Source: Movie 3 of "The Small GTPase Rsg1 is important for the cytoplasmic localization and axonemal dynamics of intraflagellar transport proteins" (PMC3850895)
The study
The authors use multiciliated cells of the Xenopus laevis embryonic epidermis to ask what the small GTPase Rsg1 does in building cilia. They knock Rsg1 down with morpholinos and examine axonemes, basal bodies and intraflagellar transport (IFT), the system that carries cargo along cilia as multi-protein complexes called trains.

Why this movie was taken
It is the control (no Rsg1 knockdown) for a companion movie of an Rsg1 knockdown cell. A live stage 26/27 embryo, mounted flank down in agarose, expresses GFP-IFT43 from injected mRNA. IFT43 belongs to IFT-A, one of the two IFT sub-complexes. The single greyscale panel shows the GFP signal in axonemes of a multiciliated cell, by high-speed confocal imaging with a 100x objective. Frames are about 0.5 s apart; the printed clock runs to about 10 s. Scale bar 3 µm (lower left). A small colour bar above the clock is not explained.

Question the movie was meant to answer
How is GFP-IFT43 distributed along the axonemes of a control cell, and does it move, and if so how?

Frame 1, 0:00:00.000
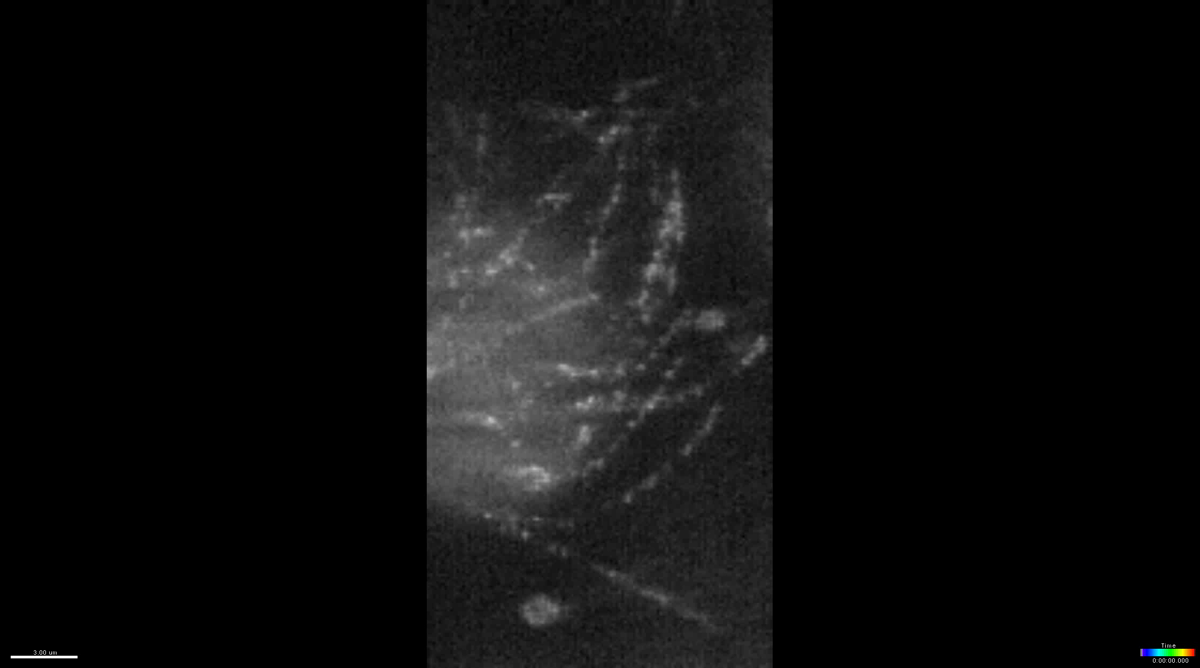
A multiciliated epidermal cell extends many motile cilia from its apical surface, each built on a basal body and supported by a microtubule axoneme. Axonemes grow at their tips but cilia make no protein of their own, so IFT must ferry components in and out. In other ciliated systems, kinesin-2 hauls trains to the tip and dynein-2 brings them back. IFT-A, which includes IFT43, is needed especially for the return and for importing some membrane proteins, yet it rides trains both ways. The movie asks whether IFT43 loads onto normal trains and moves, as the baseline for cells lacking Rsg1.

GFP-IFT43 already occupies the axonemes here, mostly as rows of small, uneven puncta along curved, splayed cilia, as expected if IFT-A is packed into discrete trains. A few stretches look more continuous, where trains may lie too close to resolve or cilia overlap. The diffuse signal beneath is probably the cytoplasmic pool in the cell body. Two larger round bodies among and beyond the cilia could be swollen ciliary tips or shed material; I can't tell which. The axonemes are sharp, so these cilia are not beating fast, perhaps because they are pinned by the mounting. One frame cannot show whether the puncta move, or in which direction.

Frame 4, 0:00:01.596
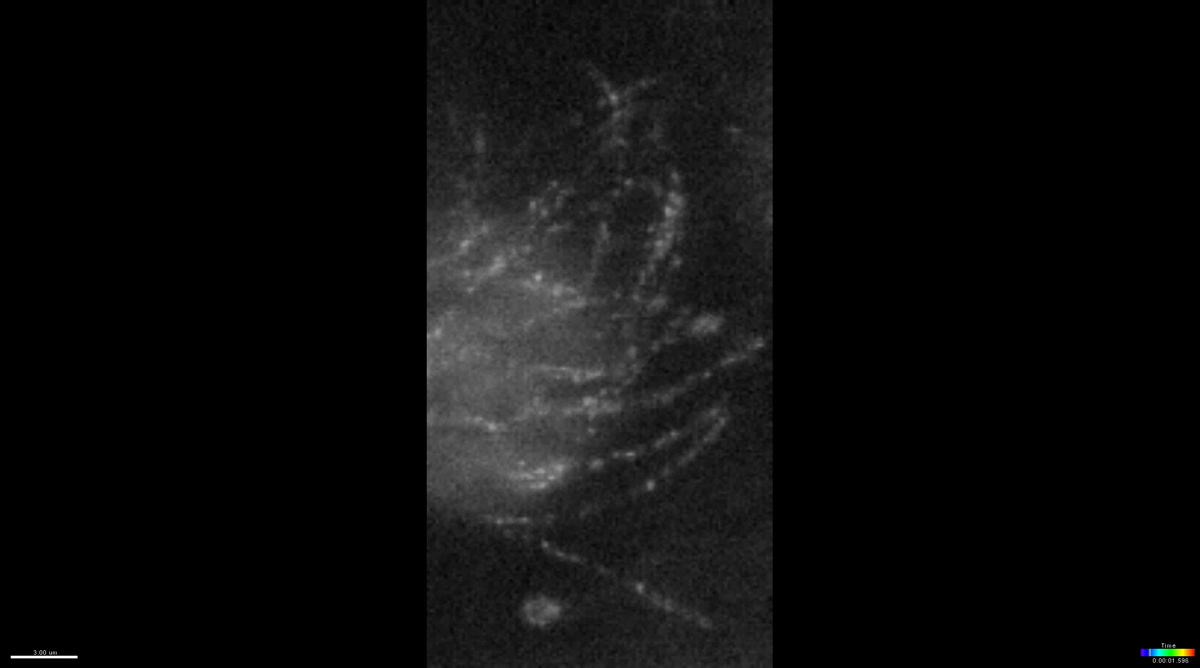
The cilia are still repositioning, so part of the change in GFP-IFT43 is whole axonemes carrying their trains with them. Over 1.6 s, beaded cilia beside the cell body took new paths: one formed a hooked curve, and by the end two beaded lines converged toward the same distal point. The shafts stay fairly sharp, so this is probably slow or intermittent bending by axonemal dynein, or drag from neighbours or fluid, rather than continuous beating. My earlier suggestion of pinning holds only for some cilia.

The straight cilium projecting from the cell's lower edge is the better test, because it hardly moved. A bead close to the cell edge advanced along it in every frame, about 1 µm in 1.6 s or 0.65 µm/s, toward the tip. That is what kinesin-2 hauling an IFT train would produce, and it sits within the 0.3–0.7 µm/s reported for IFT proteins in mammalian cilia (PMC4171540). Farther out, a fairly even streak became separate beads with one brighter spot midway; those are too close together for me to match yet. The isolated round body kept both place and signal, unlike the trains.

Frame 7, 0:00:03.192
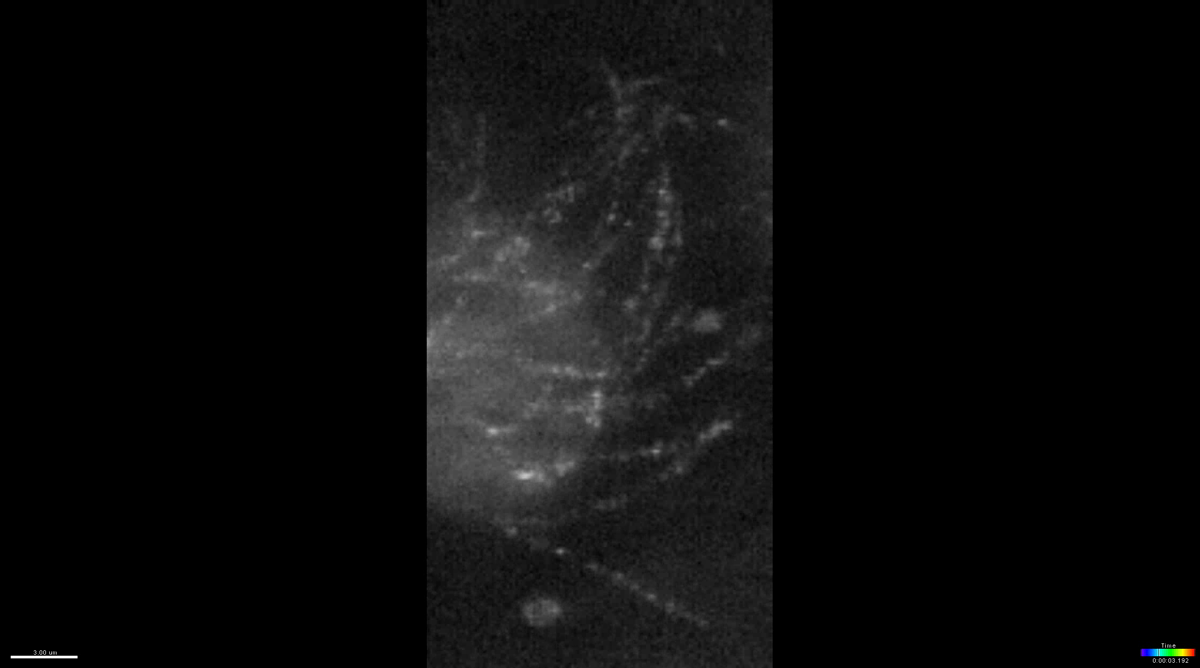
On the straight lower cilium, GFP-IFT43 is being carried both ways along a stationary axoneme. The shaft and tip held position while the bead near the cell edge kept moving outward, another 0.7 µm in 1.6 s or about 0.45 µm/s, as expected of kinesin-driven transport. The bright midway spot went the other way: it dimmed into a row of smaller beads, but its successive positions step about 1 µm toward the cell, roughly 0.65 µm/s. That looks like a returning train, probably pulled by dynein-2, although it is faint in the last two frames and could be confused with neighbouring beads. Two more distal beads stayed where they were, so the axoneme itself did not slide.

Elsewhere the cilia are clearly bending. One beside the lower edge of the cell curled into a loop and left it within about a second, and a neighbour's long beaded line broke into short segments, probably as parts left the focal plane. The brightening at the cell's lower edge is therefore more likely converging cilia, or one seen end-on, than newly accumulated IFT-A. Both round bodies stayed put.

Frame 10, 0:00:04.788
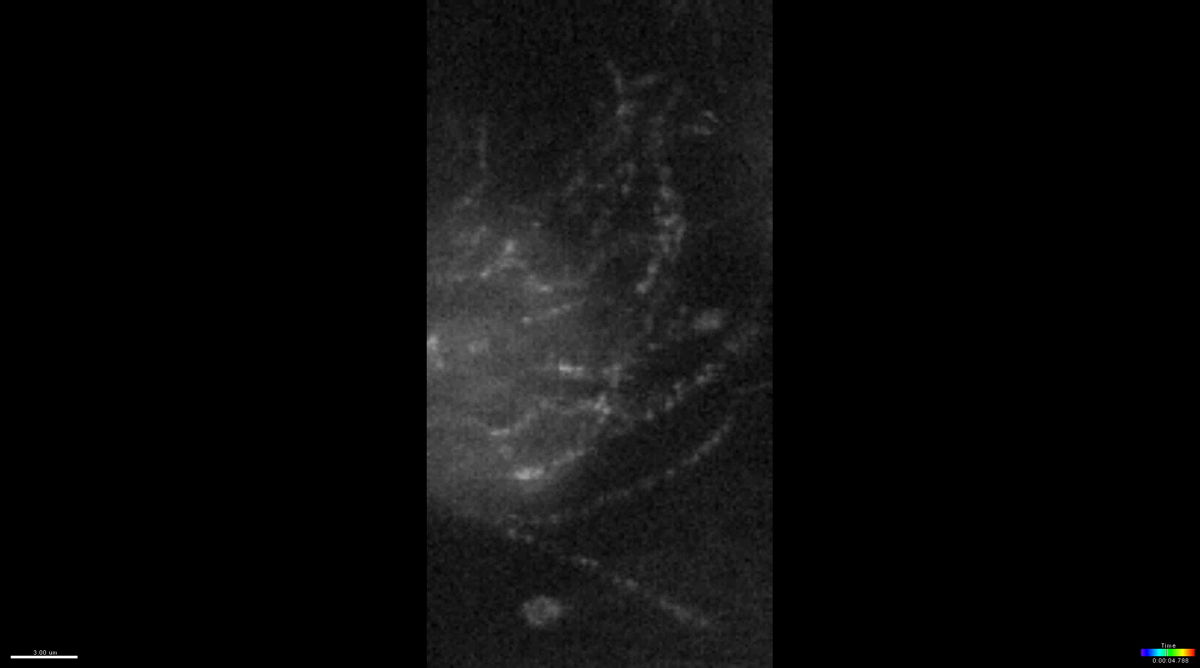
GFP-IFT43 trains now approach each other on the straight lower cilium. Its shaft and tip held still while the proximal bead advanced about 1.1 µm toward the tip, roughly 0.7 µm/s, continuing the same outward run. The base-ward bead became easier to see and moved about 1.3 µm toward the cell, roughly 0.8 µm/s, until the two lay about 0.5 µm apart. Opposite movement on one fixed axoneme cannot come from bending or drift, so this is good evidence for two-way IFT, with kinesin-2 and dynein-2 the likely motors. The distal end brightened slightly, which could mean trains near turnaround, or just better focus.

The curved cilium that emerges beside the straight one shows trains along nearly its whole length: scattered segments became an almost unbroken row of beads from near the cell edge to its distal part. It filled in within about a second while the shaft changed position, so it most likely swung into the focal plane rather than loading new IFT-A.

The bright patch at the cell's lower edge persisted. A foreshortened proximal axoneme fits, but an IFT-A pool near the ciliary base is also possible.

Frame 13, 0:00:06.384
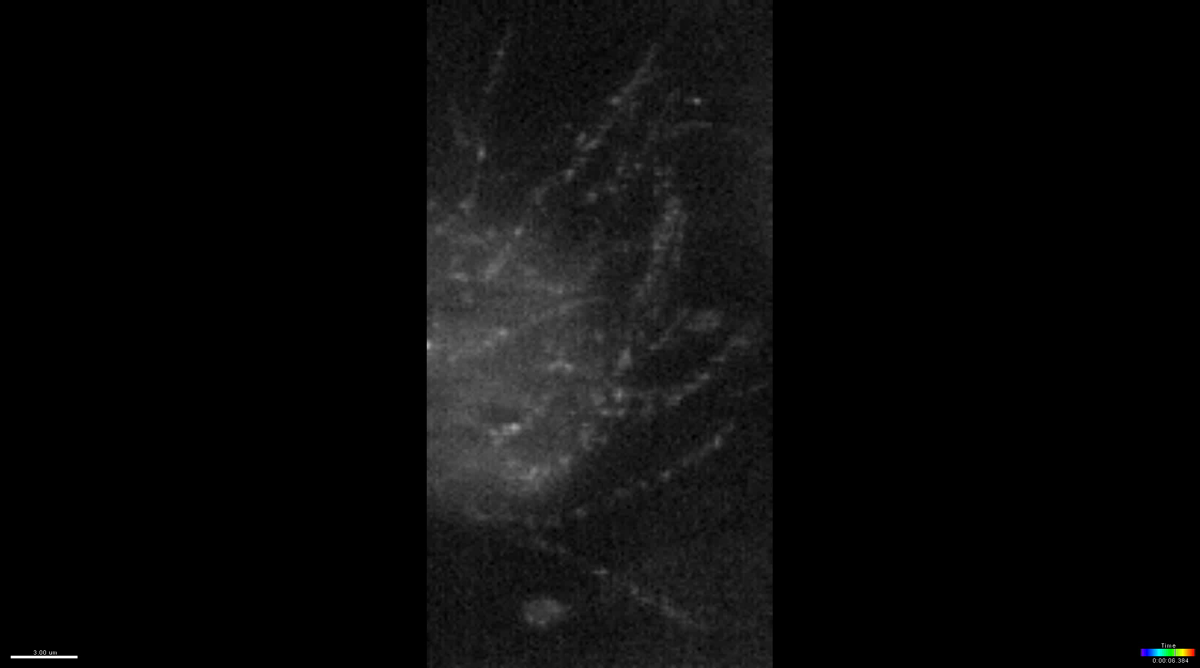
On the straight lower cilium, the outward GFP-IFT43 train meets the returning one and carries on. The outward bead advanced about 1 µm toward the tip in 1.6 s, roughly 0.6 µm/s, with no change of pace where the two beads merged. Passing on the same axoneme is therefore the simplest reading; in Chlamydomonas, trains reverse only at the tip and base (PMC5662288). I can't follow the returning bead with confidence beyond the merger. A more distal bead crept only about 0.3 µm.

The curved cilium beside it has stayed nearly still and now gives a second track. A bead near its base moved outward by about 1.2 µm, roughly 0.75 µm/s, so outward transport is not peculiar to one cilium.

Above the cell body, forked, overlapping cilia gave way over about a second to a nearly straight beaded line running from the cell to a distal end roughly 12 µm away. That approaches the length of one epidermal cilium, about 15 µm when fully regrown (PMC12019409), though two lying end to end could look the same. Its signal appeared along a long stretch at once, so bending into the focal plane explains it better than train loading. The patch at the cell's lower edge dimmed and spread into puncta, which favours shifting, foreshortened axonemes over a fixed basal pool.

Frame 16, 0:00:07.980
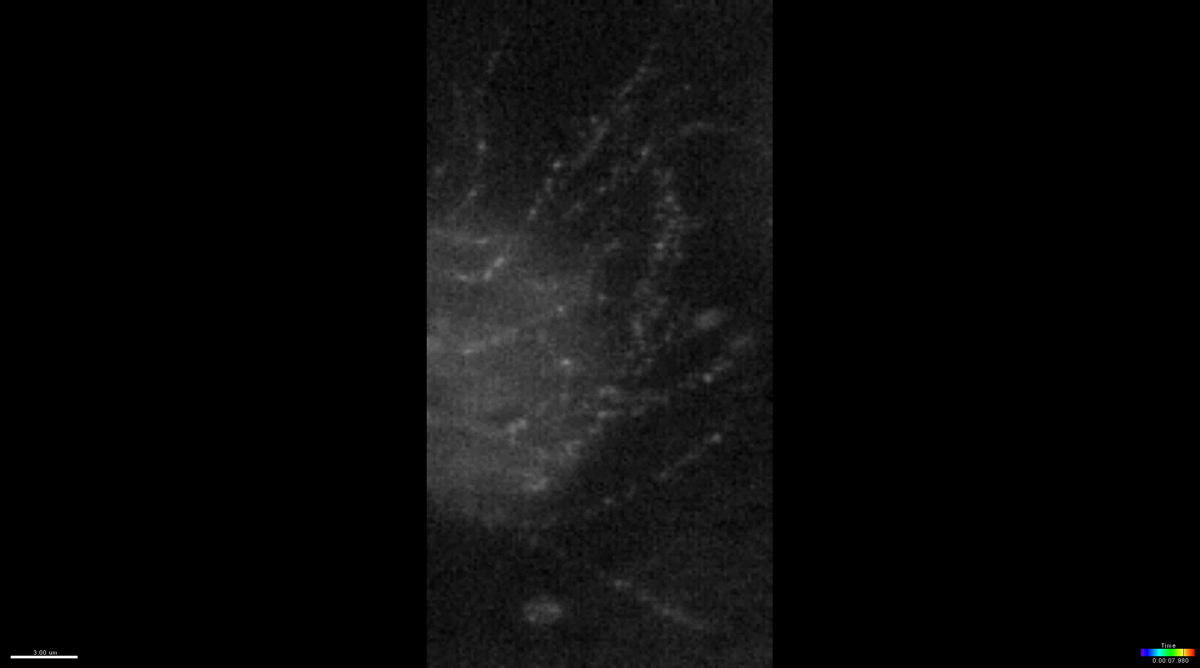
GFP-IFT43 trains travel toward the tip on two neighbouring cilia at once. On the straight lower cilium, the shaft held its line while the outward bead advanced another 0.9 µm in 1.6 s, roughly 0.55 µm/s. It has now moved the same way in every frame since the start, close to 5 µm in 8 s, a steady run at about 0.6 µm/s that fits kinesin-2. A nearer-base bead that was briefly visible showed little displacement before it was lost as the proximal shaft faded, which probably reflects focus.

On the curved cilium, the outward bead advanced about 1.4 µm, roughly 0.85 µm/s. Yet a bright bead about 1 µm short of that cilium's distal end stayed put, so not every particle moves: it may be a paused train or IFT-A held near the tip for turnaround. No return run stands out in this interval.

Above the cell, the long beaded line separated into a hooked segment over the cell surface and a distal segment set off from it. I had favoured one cilium; two overlapping cilia now look at least as likely.

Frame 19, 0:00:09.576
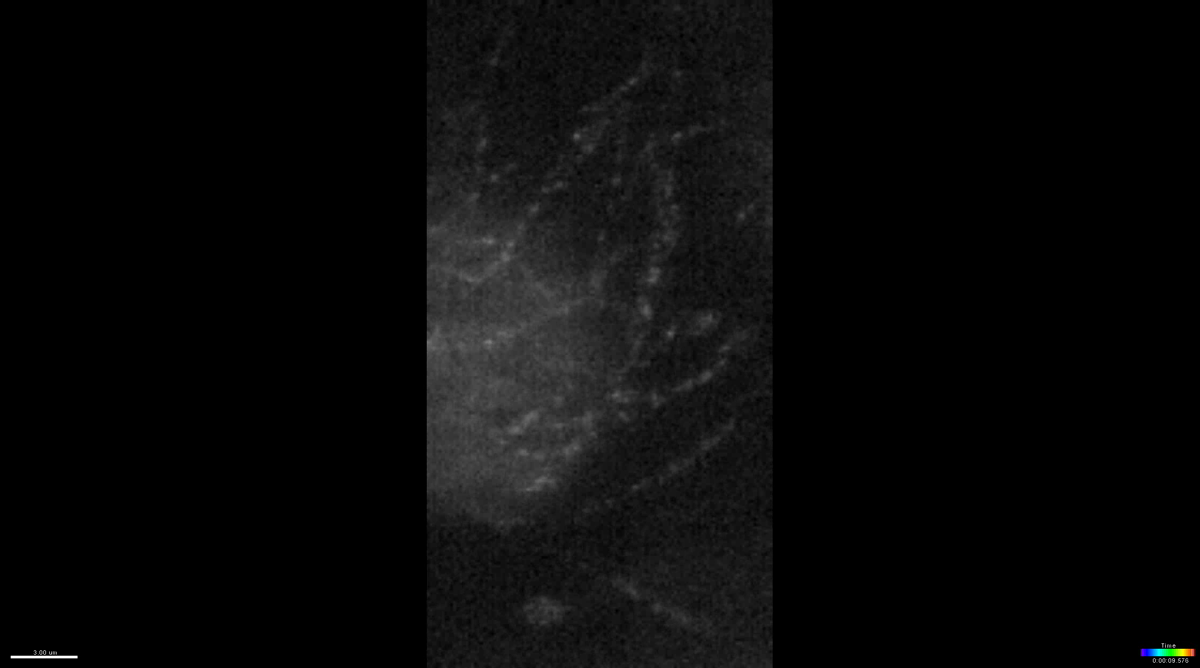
GFP-IFT43 is still being moved outward, now most clearly on the curved cilium. Its outward bead advanced about 1.4 µm toward the tip in 1.6 s, roughly 0.9 µm/s, continuing the run that began near its base. The bright distal bead on the same cilium held its place for at least another half-second, then faded into a more even row along the shaft. The row extends about 1 µm beyond the bead's position, so I would now call it a paused train below the tip rather than IFT-A held for turnaround. It may have moved on or left focus.

On the straight lower cilium, the outward bead merged into a bright stretch of closely spaced trains and can no longer be followed, so I can't say whether it paused or kept going. The shaft near the cell has almost faded from view.

Bending still dominates elsewhere. Beyond the cell, ragged, doubled puncta settled into one beaded line, probably as neighbouring cilia aligned or slowed. The hooked segment over the cell rejoined the line above it, so one long cilium is again plausible.

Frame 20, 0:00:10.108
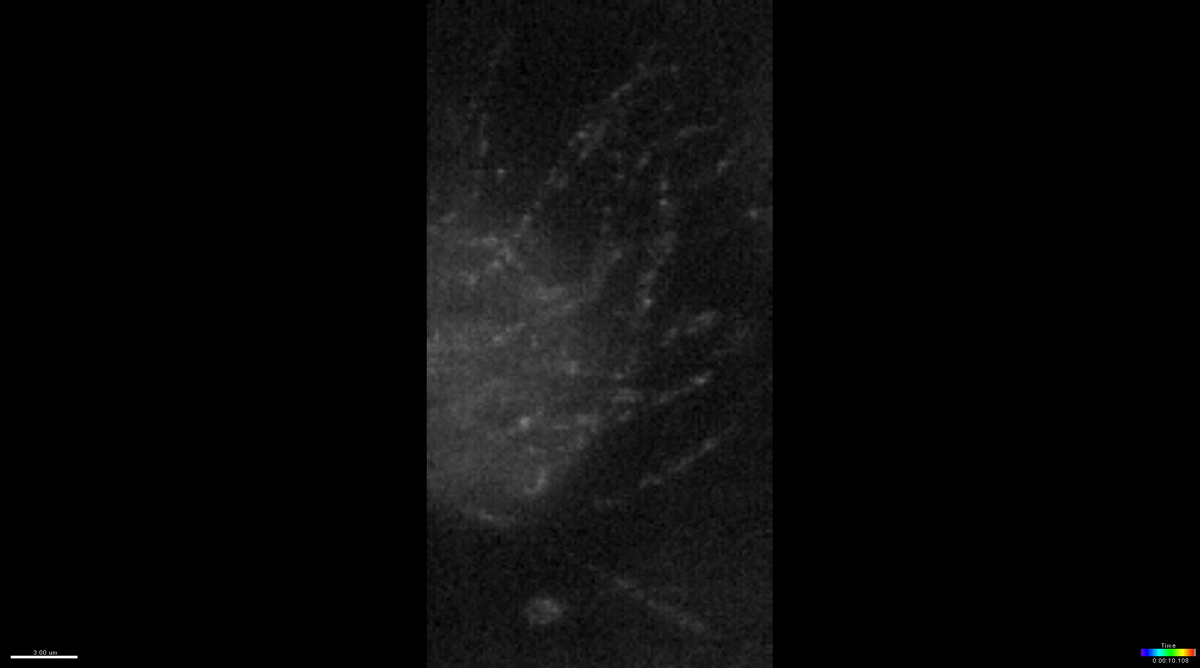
GFP-IFT43 trains stay on the axonemes, but a single half-second step adds little about transport. On the curved cilium, the outward bead may have advanced another 0.4 µm. Its shaft dimmed over the last micron before the tip, while a bead became brighter about 0.5 µm nearer the cell than the earlier paused one. That could be a train moving back, but a fading and a newly visible bead would look the same. On the straight lower cilium, the shaft kept its line and I can't match its beads from one frame to the next.

At the cell's lower edge, a streak became a small hook, and the cilium lines over the surface and beyond the cell broke up again, which fits bending. The lower round body stayed in place with its signal spread through it rather than confined to a rim, so it still gives no clue whether it is a swollen tip, a curled cilium or shed material.

Across the movie, this control cell carries closely spaced IFT-A trains: a steady outward run on each of two cilia at about 0.6–0.8 µm/s, one probable return run of similar speed, and some particles that stay put.

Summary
Multiciliated epidermal cells maintain each axoneme by IFT, which moves cargo between base and tip. In other systems, kinesin-2 drives outward movement and dynein-2 the return, with IFT-A on trains both ways. Here GFP-IFT43 occupied axonemes as uneven rows of puncta from 0 to 10.1 s, consistent with many closely spaced trains, above a diffuse signal that is probably cytoplasmic.

Most large changes came from cilia bending or changing focus: loops and hooks formed by 3.2 s, a long beaded line straightened above the cell by 6.4 s, and it split by 8.0 s. The straight lower cilium held its line while its trains moved. One bead ran tip-ward from 0 to 8.0 s, about 4.8 µm at a steady 0.6 µm/s. A second moved base-ward from about 1.6 to 4.8 s, some 2.3 µm at 0.7 µm/s, until the two met; the outward bead carried on without slowing. On the curved cilium beside it, a bead ran about 4.7 µm tip-ward from roughly 4.3 s to the end, at 0.8 µm/s. The shaft of the straight cilium near the cell faded late. Signal fell smoothly by about a third in the cell body as well as across the whole image, so this is probably bleaching, with focus adding to it locally, rather than IFT-A loss.

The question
Largely answered. In this control cell GFP-IFT43 forms discrete, closely spaced puncta along axonemes, with no consistent large accumulation at tips. The straight cilium at 3.192 s and the curved cilium at 6.384 s show this best.

It moves, and in both directions. Outward transport is well supported: two cilia each carry a bead that advances over many frames while the shaft stays put. The return rests on one run, fainter around 2.7–3.2 s, but its opposite direction on a fixed axoneme cannot be bending or drift. The speeds lie at or slightly above the 0.3–0.7 µm/s reported for mammalian cilia (PMC4171540) and are slower than Chlamydomonas trains, at about 2–3 µm/s (PMC5662288). Too few trains can be followed to compare outward and return speeds, and the motors were not labelled.

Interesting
1. Some puncta stayed put while others advanced on the same axoneme, notably a bead about 1 µm short of the curved cilium's tip from 6.4 to 8.5 s. Trains may pause, or IFT-A may bind the axoneme locally. Moderate confidence that it stayed, low on why; in Leishmania, sticking flagella to a slide increases train stalling (PMC11148470). Kymographs at 10 frames per second or faster, with an axoneme marker, would test this.

2. Neighbouring cilia behaved differently: some bent slowly while the lower one stayed straight, although mature epidermal cilia normally beat many times per second. Mounting, imaging stress or immaturity could explain it. I'm confident of the difference, not the cause. Brightfield beat recordings before and during fluorescence imaging, with and without agarose, would separate these.

3. Two round GFP-IFT43 bodies stayed in place; the lower one shows signal throughout, without a consistent bright rim. They could be swollen tips, curled cilia or shed vesicles holding IFT-A. Confident they persist, unsure what they are. Membrane and axoneme markers with z-stacks would distinguish them; photobleaching would test whether they exchange IFT43 with a cilium.

